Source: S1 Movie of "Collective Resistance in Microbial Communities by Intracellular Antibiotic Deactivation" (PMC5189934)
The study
The authors grow bacteria that carry a chloramphenicol resistance enzyme together with susceptible Streptococcus pneumoniae, in liquid culture, on microscope slides and in mice, and test how each fares under the antibiotic. The enzyme, chloramphenicol acetyltransferase (CAT), attaches an acetyl group to the drug, which then cannot bind ribosomes.

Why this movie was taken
It is the single-cell test with two species that share the human nasopharynx. Staphylococcus aureus LAC pCM29 expresses CAT and GFP (green) from a multi-copy plasmid. S. pneumoniae D-PEP2K1 is chloramphenicol-susceptible and has no GFP (dark in phase contrast). Both are spotted on a 10% polyacrylamide slide with growth medium and 3 µg/ml chloramphenicol (minimal inhibitory concentration for S. pneumoniae 2.2 µg/ml), at 37 °C. One panel, phase contrast overlaid with GFP fluorescence. Printed clock in h:min, starting at 01:00 after cultivation start; last usable frame 17:00. Methods give one image per 10 min; the interval in this file is not certain. Scale bar 5 µm.

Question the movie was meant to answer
Does each species grow and divide on this surface, and if so, when and where?

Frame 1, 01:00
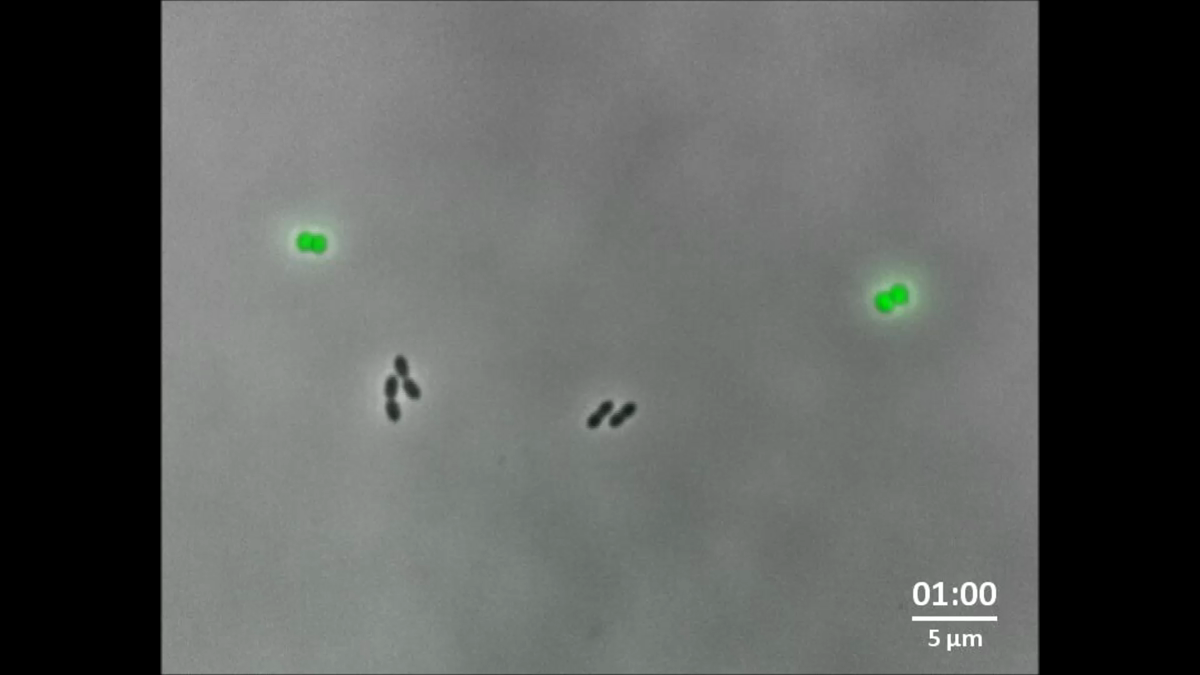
Two nasopharyngeal species share one drug-loaded surface, and at 01:00 both are present only as a few founder cells. *S. aureus* forms two GFP-bright pairs of round cells, each probably sisters still joined after division. *S. pneumoniae* forms two small groups of dark, slightly elongated cocci, about four cells in each, arranged as the diplococci typical of this species. The nearest *S. aureus* pair lies roughly 10 µm from one pneumococcal group, and the other pair is nearly twice that from the second group.

Chloramphenicol is known to enter cells and block peptide-bond formation on the large ribosomal subunit, usually halting growth without lysing the cell. At 3 µg/ml, just above their MIC, the pneumococci should be held back. In *S. aureus*, CAT uses acetyl-CoA to inactivate drug that diffuses in, so each cell protects its own ribosomes and also acts as a sink for drug from the shared medium. The experiment asks whether that sink can eventually rescue susceptible neighbours.

The GFP shows that *S. aureus* carries and expresses the plasmid, though it does not measure CAT activity. With so few CAT-producing cells, the drug is probably still near its starting concentration. The pneumococci look intact and phase-dark, but one frame cannot tell arrested cells from growing ones.

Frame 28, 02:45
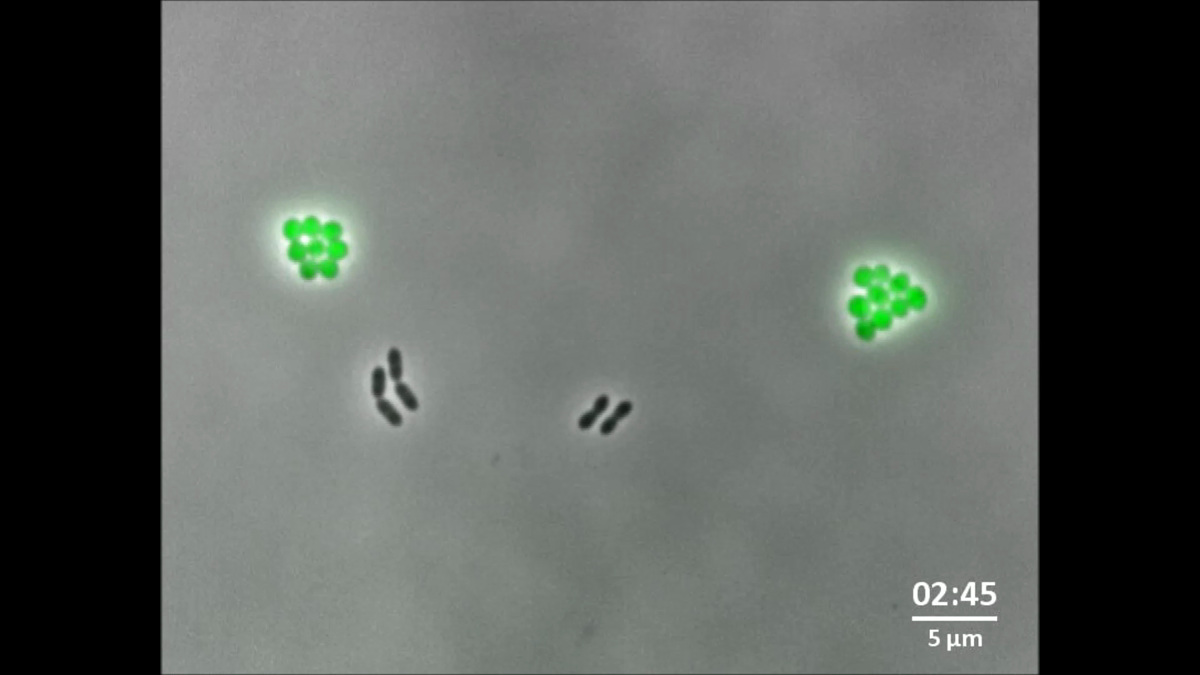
*S. aureus* is dividing despite the drug, while *S. pneumoniae* lengthens without completing a division. Each staphylococcal pair forms a tetrad, the right-hand one by 01:30 and the left-hand one by 01:45, and then reaches about eight or nine cells by 02:45. That is roughly two doublings per colony. The pair-to-square step fits the known *S. aureus* habit of dividing in successive perpendicular planes. All daughters keep their GFP, so the plasmid is being inherited and expressed, and translation is evidently working well enough to support division.

The pneumococci still number about four per group. Both groups lengthen by about a third, those nearer *S. aureus* only a little more than the others, and the nearer cells shift apart. They are therefore slowed rather than immediately arrested, probably because some ribosomes remain free of drug at a dose just above the MIC. Pneumococci kept alone under the same drug (S2 Movie) also enlarge by about a quarter in this time. This is therefore mostly residual growth that needs no *S. aureus*, rather than rescue by drug removal.

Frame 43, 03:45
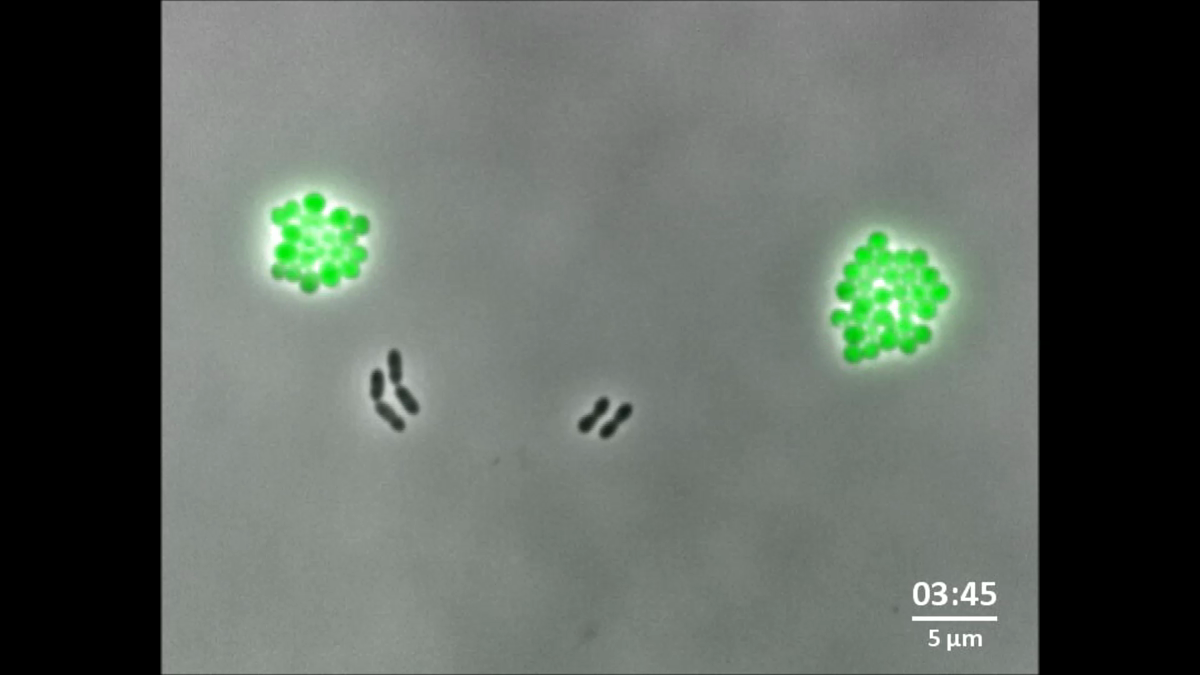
*S. aureus* keeps dividing under the drug, while *S. pneumoniae* has nearly stopped. The left-hand staphylococcal colony grows from eight to roughly 20 cells and the right-hand one from nine or ten to about 30, a doubling time of roughly 40-45 minutes. Divisions within each colony are no longer in step, and the daughters stay packed together as an expanding cluster. All retain GFP; the paler colony centres probably reflect phase halo and crowding rather than plasmid loss.

Both pneumococcal groups still have four cells and lengthen by only about 5% in this hour, as pneumococci without *S. aureus* also do (S2 Movie), which fits residual growth rather than the start of rescue. They remain phase-dark and intact, as expected of a drug that stalls translation without lysing cells.

Being close to *S. aureus* gives no visible advantage yet. A small molecule should diffuse across 10 µm within seconds, so drug that these few cells remove is probably replaced quickly from the surrounding gel. Rescue would then need more CAT-producing biomass, enough either to hold a depleted zone around a colony or to lower the wider drug pool.

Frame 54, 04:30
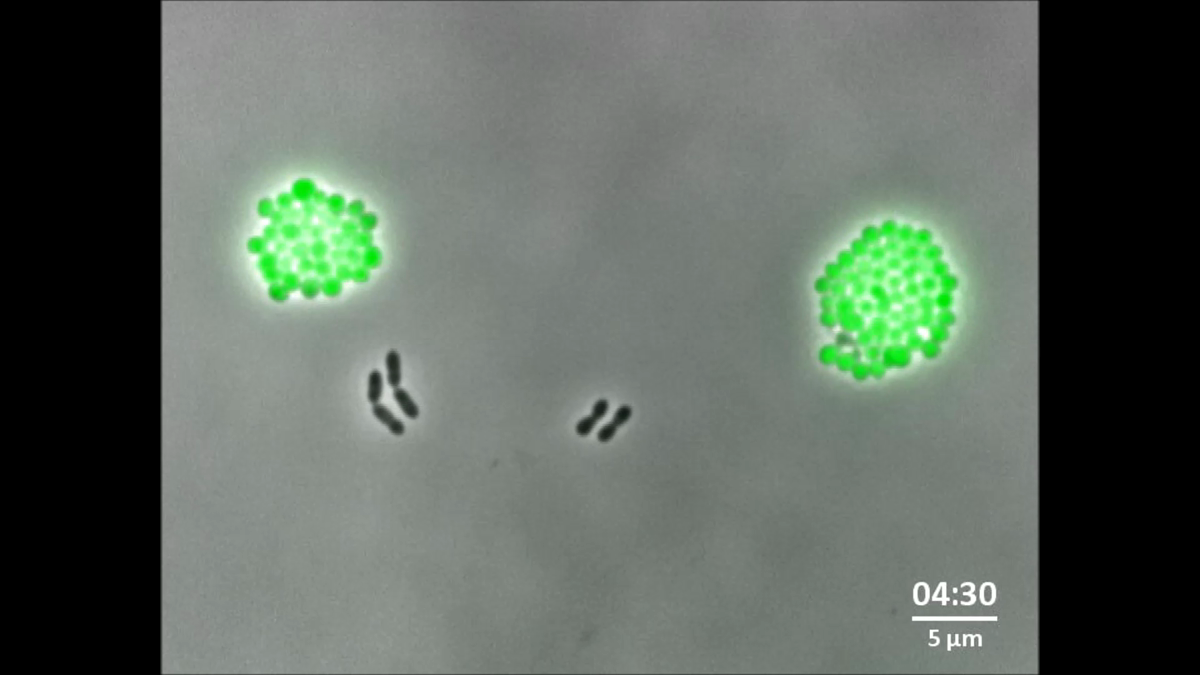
*S. aureus* continues to multiply while *S. pneumoniae* stays arrested. Between 03:45 and 04:30 the left-hand staphylococcal colony grows to about 35-40 cells and the right-hand one to about 60, close to another doubling. Both become rounder as daughters fill gaps and push their neighbours outward, so CAT-expressing cells still have enough working ribosomes for near-steady growth.

At the edge of the right-hand colony, one or two *S. aureus* cells have become grey and almost without GFP by 04:30. Plasmid loss should dim GFP gradually, as existing protein is diluted over several divisions. Loss within about 15 minutes therefore points more to a damaged envelope leaking its contents, though a cell shifting out of focus is possible.

Both pneumococcal groups keep four intact, phase-dark cells with no measurable lengthening. CAT-producing biomass has grown, but drug around the pneumococci is probably still inhibitory.

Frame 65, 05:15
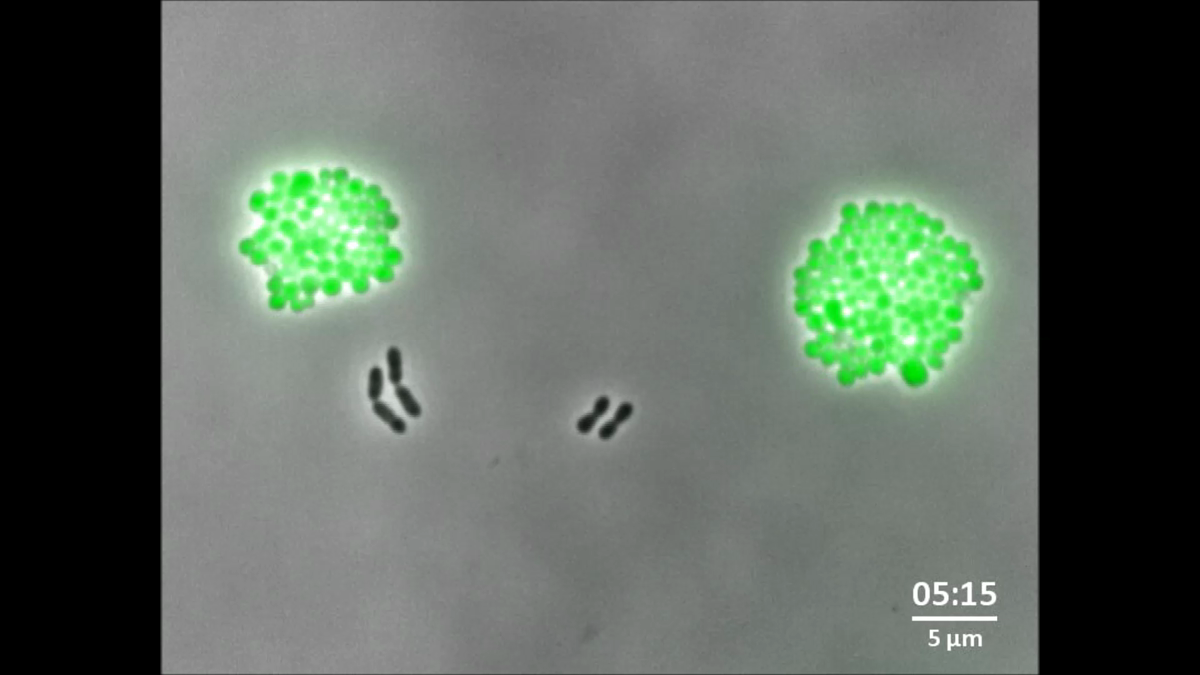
*S. aureus* still grows through the chloramphenicol, but perhaps less quickly, while *S. pneumoniae* beside it may be gaining a little length again. Between 04:30 and 05:15 the right-hand staphylococcal colony widens from about 8-9 to 11 µm, and both colonies cover roughly 1.5 times their former area. That is short of the earlier near-doubling, unless some daughters are being pushed out of the single layer.

A few *S. aureus* cells behave differently. One at the lower edge of the right-hand colony swells well beyond its neighbours while keeping strong GFP, so it probably keeps growing with division delayed. The first grey cells stay dim through 05:00, and others dim at the edges of both colonies. Persistence over half an hour makes a brief focus shift less likely and favours sporadic envelope damage. CAT released this way would lack the acetyl-CoA supply of a living cell, so it should detoxify little drug.

Both pneumococcal groups keep four cells. Those near *S. aureus* lengthen by about 7% in total and the distant group by about 2%. The gain is small, but pneumococci kept without *S. aureus* have stopped enlarging by now (S2 Movie), so slight early relief from the drug is possible.

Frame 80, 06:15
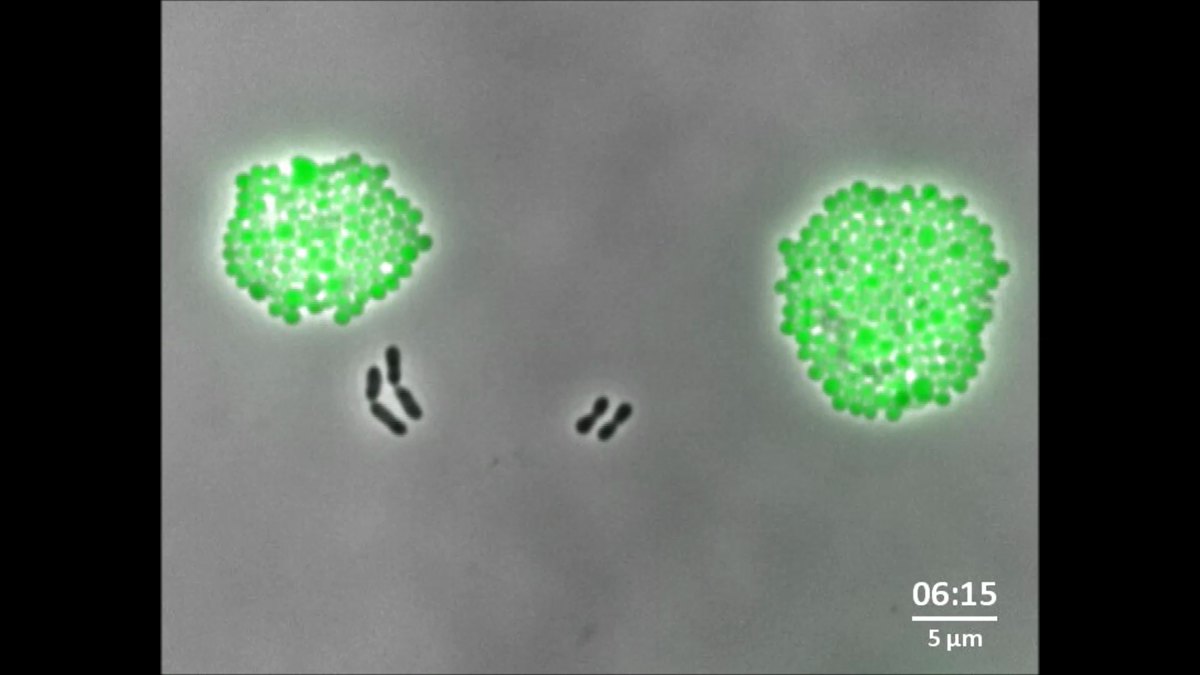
*S. aureus* keeps multiplying under the drug while its spread slows, and the pneumococci nearest to it keep slowly lengthening. Over this hour both colonies cover about 1.5-1.6 times their former area, and the right-hand one reaches about 14 µm across. That is an area-doubling time of roughly 90 minutes, against 40-45 earlier. Interior cells look smaller, so cell number may rise faster than area; crowding or local nutrient depletion could contribute.

At the lower edge of the right-hand colony, the swollen *S. aureus* cell gives way to a cluster of smaller GFP-positive cells between 05:15 and 05:45. This supports delayed division rather than death. An enlarged cell in the left-hand colony stays swollen. The grey, GFP-poor patch persists while neighbours grow around it, consistent with sporadic damage.

*S. pneumoniae* still has four cells per group. The group now about 2 µm from *S. aureus* gains about 10% in outline area, most clearly in its lowest cell, while the distant group gains about 2%. Pneumococci alone on the same drug gain only about 1% (S2 Movie). The nearer cells are therefore probably beginning to escape the block, although none has divided.

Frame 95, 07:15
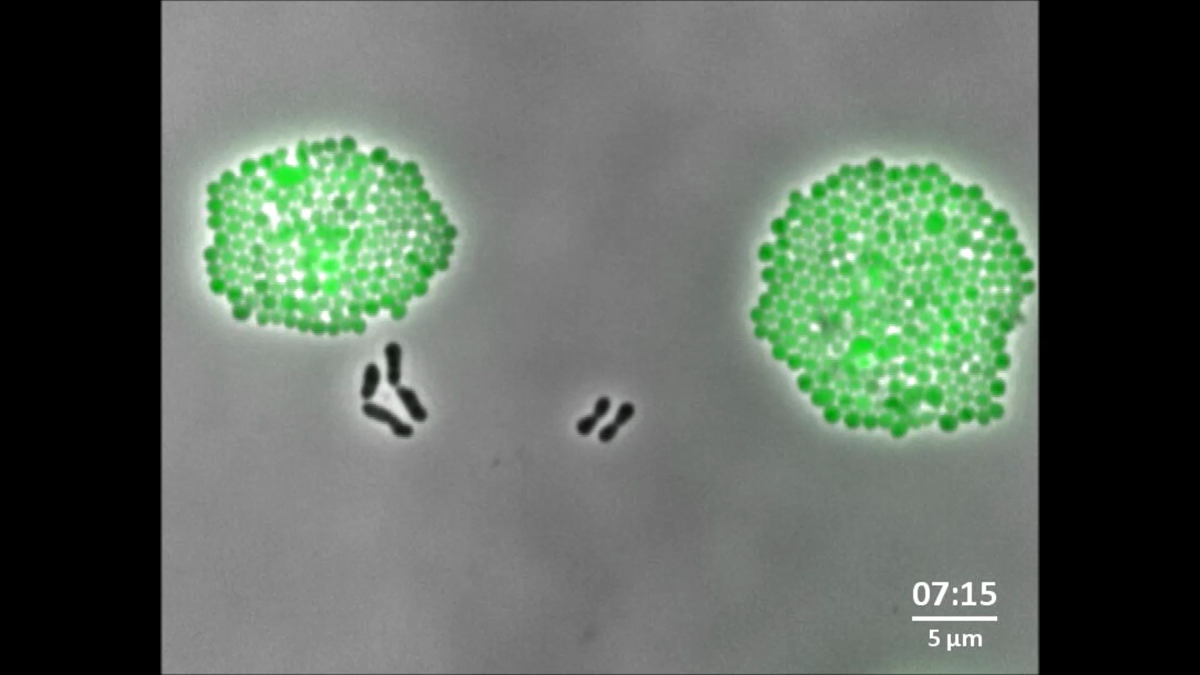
*S. aureus* keeps growing under chloramphenicol but spreads more slowly still, while *S. pneumoniae* nearest to it grows visibly faster. Both staphylococcal colonies cover about 1.4 times their former area, an area-doubling time near two hours, probably from crowding or nutrient limitation. GFP dims across most cells, leaving a few bright ones, perhaps because expression falls or the reporter bleaches. A second swollen cell in the right-hand colony is replaced by small GFP-positive cells between 06:30 and 06:45, again fitting delayed division.

In the pneumococcal group now about 1 µm from *S. aureus*, the lowest cell lengthens from roughly 2.5 to 3.2 µm and kinks at a constriction by 07:15. Its three neighbours lengthen by roughly 5-10%, so the group's summed length rises by about 13%. The distant group gains about 2%, and pneumococci kept alone on the drug have stopped (S2 Movie). Local relief from the drug is the likeliest reading, although there are still four cells and bending alone would not prove growth. Pushing by the colony is less likely, because the cell nearest to it has barely moved.

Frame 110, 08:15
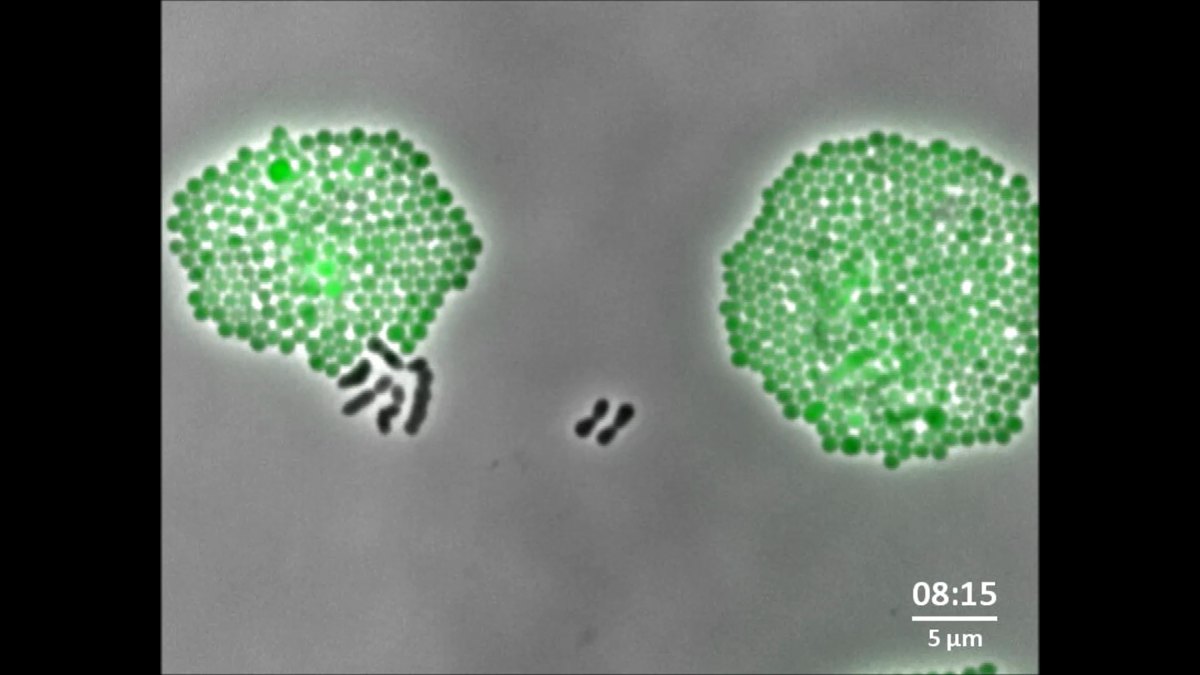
*S. pneumoniae* touching the left-hand *S. aureus* colony now divides, continuing the growth seen at 07:15. By 07:45 its lowest cell bends sharply at the constriction, and by 08:00 the two arms have become separate cells. The cell on the far right lengthens from about 2.3 to 4.4 µm, probably as a short chain. Summed length rises roughly 1.4-fold; contact and pushing can turn cells, but not add this length.

The distant pneumococci, two unseparated diplococci about 6 µm from the right-hand colony, do not divide. They are not inert: one lengthens by about 7%, both gain about a tenth in outline area, and they look darker. Pneumococci without *S. aureus* gain nothing over this hour (S2 Movie). Local detoxification probably explains the contrast between the groups, because a colony consuming drug continuously can maintain a depleted zone comparable to its own size, with weaker relief farther out. With one group at each distance, differing recovery between cells remains possible.

Both *S. aureus* colonies spread about 1.4-1.5-fold, so expansion has not slowed further. One bright swollen *S. aureus* cell in the right-hand colony vanishes between 08:00 and 08:15, leaving a grey, GFP-poor patch that suggests lysis. A third GFP-positive colony enters from below, adding to the CAT-bearing population.

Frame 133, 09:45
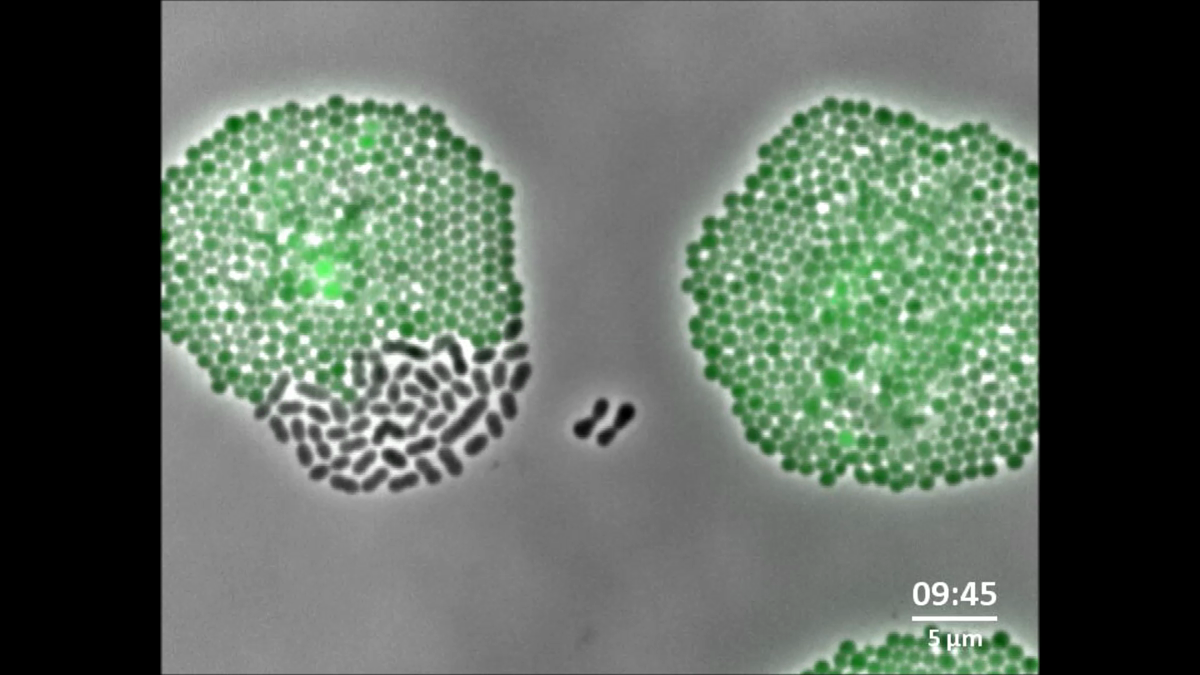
The pneumococci beside the left-hand *S. aureus* colony now divide rapidly, rising from about seven cells or short chains to roughly 55-60 cells. Their summed length grows about five- to sixfold in 90 minutes, a doubling time near 35-40 minutes, so most of their ribosomes are probably drug-free. They now outpace the left-hand staphylococci, whose visible area grows only about 1.5-fold.

The distant diplococci, now about 5 µm from the right-hand colony, still do not divide and gain almost no length. Instead each swells at one end and becomes much darker, which suggests that they accumulate mass while septation or separation fails. Yet rescued pneumococci now grow at their own outer edge, about 5-7 µm from the nearest *S. aureus*. Distance alone, my earlier explanation, therefore no longer accounts well for the contrast. The distant cells may face more residual drug, or have been damaged during the block. Their swelling makes it less likely that they are simply dead.

The brightest swollen *S. aureus* cell vanishes between 08:15 and 08:30, leaving a blurred, GFP-poor patch rather than bright daughters. This probably reflects lysis, so not every swollen cell is merely dividing late.

